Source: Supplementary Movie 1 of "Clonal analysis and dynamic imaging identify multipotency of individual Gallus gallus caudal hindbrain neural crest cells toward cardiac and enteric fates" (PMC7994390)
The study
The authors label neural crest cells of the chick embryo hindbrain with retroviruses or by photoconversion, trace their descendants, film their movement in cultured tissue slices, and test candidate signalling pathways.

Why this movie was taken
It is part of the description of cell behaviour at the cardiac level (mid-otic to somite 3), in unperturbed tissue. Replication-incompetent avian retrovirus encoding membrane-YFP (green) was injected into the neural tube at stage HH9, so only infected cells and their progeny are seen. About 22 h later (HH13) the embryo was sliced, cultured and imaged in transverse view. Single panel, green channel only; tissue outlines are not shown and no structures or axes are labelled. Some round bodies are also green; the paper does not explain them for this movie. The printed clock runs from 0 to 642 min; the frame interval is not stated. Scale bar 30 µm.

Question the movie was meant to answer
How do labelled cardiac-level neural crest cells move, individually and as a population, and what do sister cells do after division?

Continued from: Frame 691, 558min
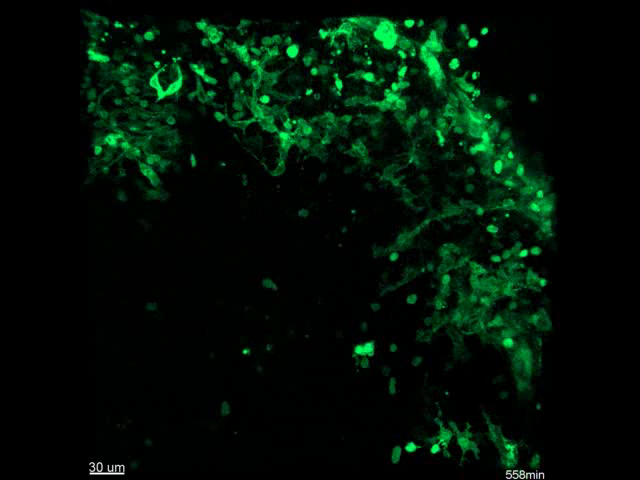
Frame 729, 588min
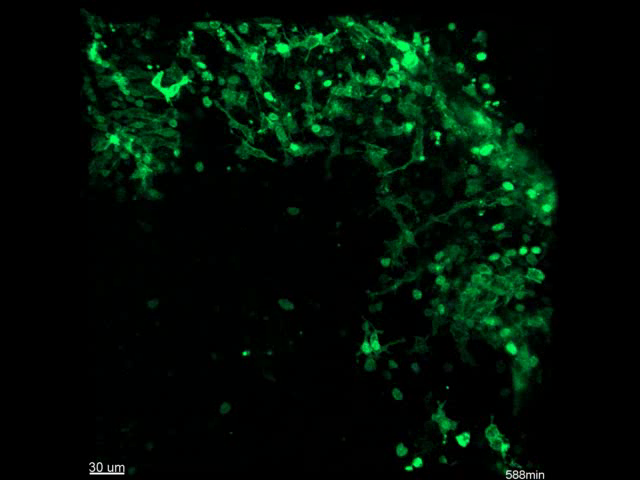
The crest population mainly reshapes its connections, while presumed sisters respread together. The spiky medial cell's two lobes put out spikes again by 564–570 min, resolve into two side-by-side bodies by 576–582 min, and at 588 min are elongated, still adjacent, with one long process reaching laterally. This strengthens the case for completed division, with sisters staying close as they regain protrusions.

In the deeper mesenchyme, the long strand thins toward the lateral band as a cell body gathers at its medial end. By 582–588 min that cell is multi-armed and joined to a dorsal neighbour, suggesting that a spread cell redistributes its adhesions while keeping older links. Above it, a curved cell or process narrows and bends medially into a hook, probably exploring.

The central group withdraws its looped ventral process, then lines up slender oblique cells. Ventrally, one spiky cell rounds by about 570–576 min and stays compact, possibly entering mitosis. Its lateral neighbour pulls a long arm in, is ring-shaped by 582 min and pinches into a figure of eight by 588 min while keeping a short process, so it is probably dividing.

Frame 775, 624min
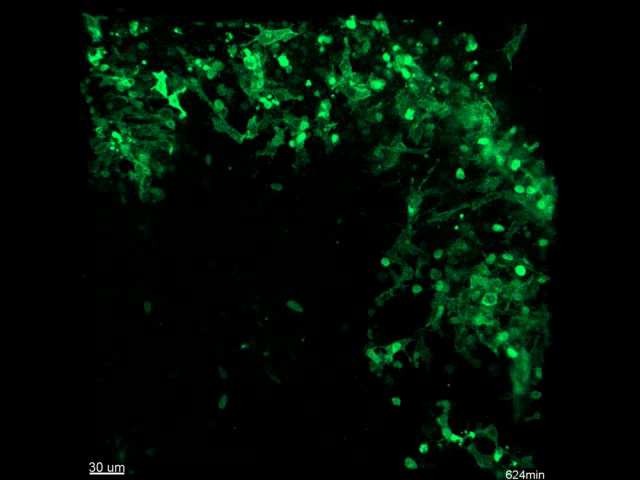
The crest cells withdraw old links and repolarise, and two sets of presumed sisters loosen without fully parting. Ventrally, the side-by-side pair respreads from about 600 min, one body shifting laterally. By 624 min they lie roughly 20 µm apart but still appear joined by thin processes. Beside the presumed neuroepithelium, the two-armed mass straightens after 606 min into two lobes linked end to end, clear of the dim neighbour it had cupped, which favours sisters.

In the deeper mesenchyme, the hook thins and retracts by about 612 min, confirming a transient probe. The multi-armed cell below sends spikes medially at 606 min, then shifts its bright body about 25 µm dorsally behind a long dorsal process, leaving its lateral strand apparently detached. Probably a new front wins as older adhesions release.

The compact ventral cell joins its spiky neighbour by 600–606 min and elongates, so the suggested mitosis is unsupported. Below the ventral pair, a small round body condenses into a bar by 618 min, probably a metaphase plate. Beyond the lateral band, a lone cell enters the field from its dorsal edge by 606–612 min and lengthens into a spindle, most likely by migration.

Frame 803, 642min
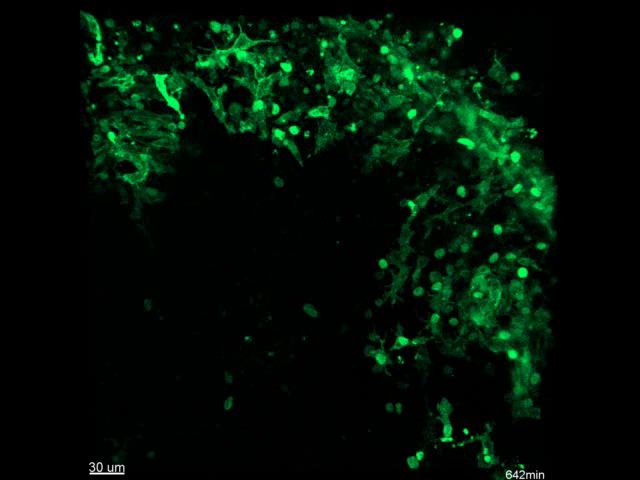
The crest network ends the movie still dividing, moving and rewiring. The lone spindle-shaped cell beyond the lateral band stretches a long rear process at 630 min, then travels about 25–30 µm toward the band, shortening behind fine spikes. This confirms that it migrates. A multi-armed dorsal cell shifts a similar distance medially, mostly before 636 min.

The ventral pair of presumed sisters stays about 20–25 µm apart, each now with its own spiky arms, so they remain neighbours while polarising separately. Next to the neuroepithelium, the two lobes merge again into one slender body, leaving their present boundary unresolved. Below the ventral pair, the bar-shaped body parts into two by 630 min, and both lie side by side to the end, a late division.

In the deeper mesenchyme, the long dorsal process gives way to a broader dorsolateral front. Central cells taper ventrally with little net advance. Overall, contacts are transient, but most cells stay in a loose, connected population, and presumed sisters that can be followed usually remain neighbours.

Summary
Cardiac-level crest cells migrate as a loose mesenchymal network, probably driven by actin protrusion and adhesion turnover, and their contacts break and re-form. The labelled population spreads roughly 80 µm toward the presumed neuroepithelium, mostly before about 160 min, of which slice shift may account for 10–15 µm, and nearly 100 µm ventrally by about 264 min. One medial leader averages nearly 1 µm/min up to 66 min. From about 264 min the ventral cells form an arc beside a smooth dark space, continuing a little farther to about 366 min. Later activity is mostly rewiring: processes extend, join and retract, and the medial group's ventral margin draws back.

Cells divide throughout. They withdraw most protrusions, become smooth rings for about 6–20 min, cleave into two small touching bodies and usually respread within 6–12 min (90–102, 132–150, 234–252, 444–462, 516–534 and 540–558 min). Chromatid-like bars separate at 0–6, 210–216, 516–522 and 618–630 min. Rounding alone is not proof: touching round cells at 36 and 420 min were neighbours rounding in turn. Other cells turn lumpy and fragment, probably by apoptosis (264–324, 480–522 min).

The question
The movie answers this partly. Population behaviour is fairly clear: most cells advance with neighbours in a changing network, but individuals can separate, reverse and rejoin, as at 180–222 and 252–324 min. Net spread shows best between 0 and 264 min.

Sisters respread in contact and stay neighbours, but they do not move as a unit. The best-followed pairs are three. One, born at 108 min, polarises in opposite directions, keeps a thin link until about 156 min and lies about 30 µm apart by 180 min; one of these sisters probably dies by 300 min. One formed at 426 min beside the neuroepithelium appears to stay in contact to the end, though its crest identity is uncertain and its boundary is sometimes lost. One formed by 558 min lies 20–25 µm apart by 642 min, each cell with its own arms. Long-term fate is unresolved: boundaries merge, cells may leave focus, and all clones share one label. Unlabelled crest is invisible, so cells that look isolated may have partners.

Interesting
1. The medial group's ventral margin recedes roughly 60 µm dorsally between 366 and 642 min, while lateral cells remain ventral. Cells within that group shift dorsally together by about 15–30 µm while the neuroepithelium and lateral cells hardly move in that direction, so bulk tissue deformation may explain part of it. A local repellent, loss of matrix adhesion or declining slice health could explain the rest. Fiducial beads, a tissue counterstain and tests of candidate repellents would help.

2. Crest cells skirt a smooth space that persists from about 234–264 min to late in the movie. It could be a vessel acting as an obstacle or guide; in quail, cranial crest and endothelial cells share migratory paths, touch and then sort out (PMC5159958). Avoidance is moderately convincing; the identity is a guess. Endothelial labelling, laminin staining and vessel ablation would test it.

3. Many round bodies behave like nuclei despite a membrane reporter: they are about 9 by 6 µm, rise from roughly 10 to 50 per frame by 216 min, some condense into bars that split, and one sits inside a dim cell with its own protrusions. A nuclear H2B-YFP version of this kind of virus exists (PMC6721792), but whether it was present here is a guess. I am confident for the splitting bars, less so for the rest. DNA dye, phospho-histone H3 and cleaved caspase-3 staining would separate nuclei, mitoses and dying cells.

